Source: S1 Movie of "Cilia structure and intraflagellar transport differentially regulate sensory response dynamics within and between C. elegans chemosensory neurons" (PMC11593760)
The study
The authors ask how cilium shape and intraflagellar transport (IFT, the motor-driven traffic that builds cilia) each contribute to chemical responses of two sensory neuron types in the worm head, ASH and AWA. AWA is an olfactory neuron whose cilium has a primary stalk and thin branches.

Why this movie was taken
It is the wild-type reference for IFT in AWA. OSM-6 is an IFT-B component tagged at its own gene with a piece of GFP (split-GFP); it fluoresces where the complementary GFP piece is also expressed (presumably only in AWA here). The single greyscale channel shows OSM-6::split-GFP. Methods: one-day-old adult hermaphrodite, anaesthetised with tetramisole; spinning disk confocal, 250 ms exposures, 4 Hz, 30 s (120 frames); played back at 20 frames per s. The white arrowhead marks the cilium base; the distal end is at the top. No clock or scale bar is visible in the two frames supplied.

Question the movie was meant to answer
Where in the AWA sensory ending is OSM-6 signal seen, and does it change position over time, and if so how?

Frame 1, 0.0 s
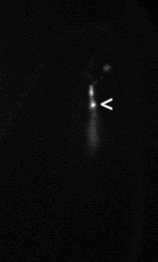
AWA is an olfactory neuron whose dendrite ends near the nose in a cilium, a primary stalk that splits into thin branches, where odour receptors meet their ligands. Cilia make no protein of their own, so tubulin and other components must be brought in from the dendrite. In C. elegans cilia generally, IFT particles gather at the base, kinesin-2 motors carry them outward along microtubules, and dynein returns them. OSM-6 (IFT52) belongs to the IFT-B complex in these particles, so its signal reports where the transport machinery is, not the membrane or the odour receptors. The recording asks whether that machinery moves along AWA's unusual cilium, and how far.

At this moment OSM-6 is most concentrated at the cilium base, consistent with a pool of particles waiting to be loaded. A second rich stretch lies along the stalk, separated from the base by a dimmer segment, possibly the transition zone. Beyond it, OSM-6 is sparse: faint threads diverge, probably into the branches, with a dim, blurred patch farther out that may be branch signal out of focus. Behind the base, the distal dendrite holds a weak, diffuse pool. One frame cannot separate travelling particles from parked ones.

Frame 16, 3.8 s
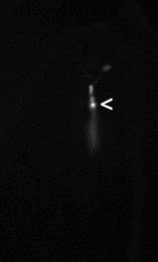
AWA is moving its IFT machinery along the stalk, and the redistribution looks mostly outward. The OSM-6-rich stretch first shifts toward the stalk's distal end and dims. By about 2 s OSM-6 bulges from the base into the proximal stalk, and over the next second this signal spreads distally. Now the distal stalk is moderately bright again, and another patch sits just beyond the base. The simplest reading is successive IFT trains leaving the basal pool, probably carried by kinesin-2. Returning trains could contribute, but I cannot pick out a clear one.

The base and the far patch hold their positions, so worm movement does not explain the change. The base stays bright throughout, as expected if it is a reservoir that is refilled as trains depart. The dim segment I suggested might be the transition zone fills in and a gap reappears farther out, so it was more likely a space between trains.

Bright OSM-6 still stops where the branches begin. The first bead on the thread toward the far patch brightens by about a quarter at 2 to 3 s, after the first train has reached the stalk's end, so a few particles probably enter this branch. The thread beyond that bead does not brighten in turn, so I cannot follow them farther.

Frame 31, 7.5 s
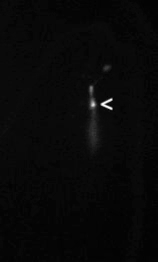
AWA keeps sending IFT trains into the stalk one after another, so the earlier outward redistribution was not a single burst. The patch just beyond the base at 3.8 s reaches mid-stalk by about 4.8 s and merges with the signal there. By 5 to 5.5 s OSM-6 swells again from the basal pool, and this train can be followed outward: its patch has left the base by 6.2 s, is in mid-stalk at about 7 s and joins the distal stalk by 7.5 s. It spends about a second beside the base, then about 1.5 s running to the far end of the stalk. A patch that advances steadily while staying compact suits motor transport, probably by kinesin-2, better than diffusion. By 7.5 s a dim gap separates the distal stalk from the base, and OSM-6 bulges from the base again, probably as the next train loads. Returning, dynein-driven trains could be hidden among these.

Beyond the stalk, OSM-6 traces a faint, beaded thread toward the far patch, which supports that patch belonging to a branch, perhaps where particles collect. A bead partway along stays put for several seconds, so low-level OSM-6 appears to reach the branch, but these frames do not show trains travelling through it.

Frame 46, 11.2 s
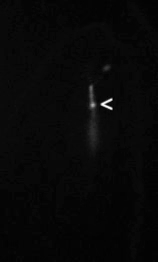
AWA launches at least two more IFT trains, and one can be followed clearly along the whole stalk. The OSM-6 bulge at the base at 7.5 s becomes a separate patch just distal to it by 8.5 to 8.8 s, passes mid-stalk at about 9.2 s, and brightens the distal end by 10 s. The base is already bulging again by then, and a new patch stands beyond it at 10.5 s. By 11.2 s this second train is in mid-stalk while the first still brightens the distal end, so OSM-6 fills the stalk almost evenly. Successive trains pass into the stalk about 2 to 3 s apart. The followed train takes about a second to move clear of the base and only about 1.2 s to cover the outer two-thirds of the stalk, a directed run that suits a motor, probably kinesin-2, better than slow drift.

The basal pool is dimmer at 11.2 s, perhaps because a train has just left, though bleaching or focus could contribute. Returning trains remain unresolved. The far patch stays put and the branch thread fades toward background, so transport into branches is still unproven.

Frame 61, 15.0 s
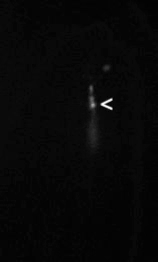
AWA delivers the train that was in mid-stalk at 11.2 s, and its basal pool is then refilled. The distal stalk brightens as that train arrives at 12 s. OSM-6 then fills the proximal stalk by 12.5 to 13 s, with a gap ahead of it, and the base brightens afterwards, by 13.5 to 14 s. The crest of this proximal signal appears to shift toward the base, the best hint so far of returning, probably dynein-driven, material, although overlapping departures could look the same. A small train leaves the swelling at 13.8 s, is in mid-stalk by 14.2 s and reaches the distal stalk by 14.5 to 14.8 s. By then another patch stands just distal to the base. Because the base recovers, bleaching alone cannot explain its dimness at 11.2 s.

The new patch advances only slightly by 15 s, while the small train crossed the outer stalk in about a second. Trains probably start slowly and speed up farther out, as motors and IFT proteins do when they cross the transition zone of other C. elegans cilia (PMC11043347), though overlapping trains could also make this one seem to linger.

The far branch patch stays put, and I see no train passing beyond the stalk.

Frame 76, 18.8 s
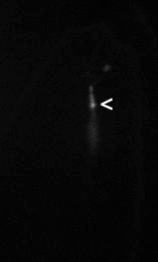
AWA carries at least two IFT trains out along the stalk and then loads and releases another. The patch that lingered just beyond the base at 15 s stretches into the mid-stalk by 15.5 s and has joined the distal stalk by about 16.2 s, so it was a departing train rather than a parked one. A second, smaller train follows close behind: a bead stands in mid-stalk at 16.5 to 16.8 s and reaches the distal stalk by about 17.2 s. Meanwhile OSM-6 swells from the base at 17 s, separates as a new patch by 18 s, and by 18.8 s tapers along the stalk.

This last train again spends about a second near the base before spreading, which supports a slow start, though gradual loading would look similar. In the worm's tail sensory cilia, single OSM-6 molecules pause about 1.8 s at the base before entering (PMC11970479), so a wait of this length is plausible. The trains pass into the stalk between about 1 and 2.5 s apart, so departures have no fixed rhythm.

A faint OSM-6 thread links the stalk tip toward the stationary far patch at 16.2 and 18.8 s. Some particles may enter that branch, but I cannot follow one along it, and returning trains remain unresolved.

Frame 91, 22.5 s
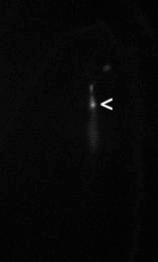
AWA delivers the last train to the distal stalk, then spends about two seconds building up the next large one. The OSM-6 that tapered outward at 18.8 s gathers into a bright bead that runs from mid-stalk at 19 s to the distal end by 19.8 s, thinning behind it. The base swells again from about 20.5 s. A small train slips out ahead of this build-up: a bead is visible in mid-stalk at 21.5 s and merges with the distal signal at 22 s. By 22 s OSM-6 also reaches from the base into the proximal stalk, with a gap separating it from the distal signal. At 22.5 s it still tapers from the base without having detached, so loading and the first part of the journey again look slower than the run farther out.

The distal stalk stays brighter than the mid-stalk through most of this. Trains probably pause there, or are remodelled and turned round for dynein-driven return, as happens at cilium tips elsewhere, although overlapping arrivals would look similar. I cannot follow a returning train.

The far patch stays in place, and no visible train leaves the stalk toward it, so the bulk of the OSM-6 traffic I can resolve is confined to the stalk.

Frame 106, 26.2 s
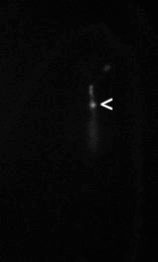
AWA sends out the OSM-6 it was loading as at least two trains, leaving its signal split between the basal pool and the outer stalk. A small train goes first, passing mid-stalk at about 23.5 s and reaching the distal stalk by 24 s. Behind it OSM-6 thickens in the proximal stalk by 23.8 to 24.2 s while the basal pool dims, as expected if the pool supplies it. A larger train then moves outward, so that by 24.5 to 25 s the stalk is almost continuously filled, and it reaches the distal end by 25.8 s. At 26.2 s the base is compact and bright again, a gap lies just beyond it, and two beads occupy the mid-to-distal stalk, probably successive trains bunching near the end. A returning train could account for one of them.

Around 23 s a short, faint spur of OSM-6 forks from the stalk tip toward the far patch, and it is gone by 23.8 s. Some particles may briefly enter a branch, but the spur is near background and does not progress, while the far patch stays put.

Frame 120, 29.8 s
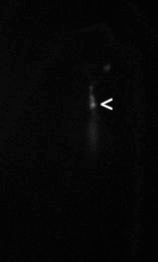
AWA clears its outer stalk while loading and releasing one more large IFT train. The inner of the two OSM-6 beads at 26.2 s moves outward and joins the distal one by 27.5 s, as expected if trains bunch near the stalk end. This distal bead stays bright until 28.8 s, then loses about half its signal within a second. Meanwhile the basal pool grows bright from 27.5 to 28.8 s, then dims as OSM-6 extends into the proximal stalk by 29.2 s and farther by 29.8 s. That exchange suggests particles leaving the pool to enter the cilium, again with a slow start.

The distal loss is far faster than the slow dimming of the dendrite, so bleaching cannot explain it. Dynein probably returns this material in small or dispersed particles, which might help refill the base. No returning train is resolved, perhaps because return trains carry less IFT protein, as in other C. elegans cilia (PMC5331336); dispersal into branches is also possible.

Over the 30 s, AWA repeatedly moves OSM-6 outward from a persistent basal pool along the stalk. The far patch stays put, so transport through the branches remains undemonstrated.

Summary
AWA maintains its cilium by moving IFT particles between a basal pool and the outer cilium. OSM-6 reports the IFT-B part of this machinery. Throughout the 30 s, OSM-6 stays concentrated at the base, with a weak, diffuse supply in the distal dendrite. From the base, AWA repeatedly sends OSM-6 outward along the stalk, probably as kinesin-2-driven trains, about a dozen in all. One swells from the base at 5 to 5.5 s and joins the distal stalk by 7.5 s. The clearest bulges at 7.5 s, separates by 8.8 s and brightens the distal end by 10 s. Another swells at 17 s and reaches the distal end at 19.8 s, and at 29.8 s OSM-6 again extends from the base as the outer stalk clears. Trains differ in size and follow one another irregularly, roughly 1 to 3 s apart. The base, dendrite and far patch all lose nearly half their signal at the same gradual rate, as expected of bleaching, but the basal pool still brightens transiently. Dynein-driven return is expected but was not resolved.

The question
The movie answers this largely. OSM-6 is clearly strongest at the cilium base and along the primary stalk, weak in the distal dendrite, and very faint beyond the stalk (0.0 and 7.5 s). It does change position: patches leave the base, run along the stalk and reach its distal part while the base and far patch stay in place (5 to 7.5, 7.5 to 10, 17 to 19.8 and 24.5 to 25.8 s). A followed train takes about 2 to 3 s from base to stalk end. The resolved movement is outward, and outward patterns dominate along the stalk. One proximal swelling seems to shift toward the base at 13 to 14 s, but no single return train can be followed, and speeds cannot be given without a scale. Faint threads suggest some OSM-6 in branches (0 to 7.5, 16.2 and 18.8 s), and the first bead on one brightens after a train arrives (2 to 3 s), but no particle visibly travels along one.

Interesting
First, OSM-6 patches spend 1 to 2 s crossing the inner third of the stalk, then cover the outer two-thirds in about 1.2 to 1.5 s, at least twice as fast. In other C. elegans cilia, motors pause at the base and speed up across the transition zone (PMC11043347), and single OSM-6 molecules pause about 1.8 s before entry (PMC11970479). Slow loading, the transition zone, or a change in the contribution of two kinesin-2 motors could each explain it here. I am fairly sure of the speed-up, not the cause. Kymographs in *kap-1* and *osm-3* mutants, with a transition-zone marker, would test it.

Second, bright OSM-6 stops near where the branches begin and sometimes gathers there (19.8 to 20 and 26.2 s). Trains may pause, turn round or disperse where the microtubules change. In AWB, another wing cilium, OSM-6 is also largely confined to the short proximal part with an organised axoneme (PMC6624019). I am fairly sure of the boundary, but weak branch signal could hide traffic. Bleaching the stalk tip, with tubulin and membrane markers, would show whether OSM-6 moves past it.

Third, a far patch stays put for 30 s. It fades at the same rate as the dendrite, while the faint glow of the body outline hardly fades, so it is probably tagged OSM-6 rather than autofluorescence. It could be OSM-6 held in a branch or an out-of-focus branch. I am sure it is stationary and moderately sure that it is GFP signal. A membrane marker, a strain lacking the complementary GFP piece, and FRAP would settle this.

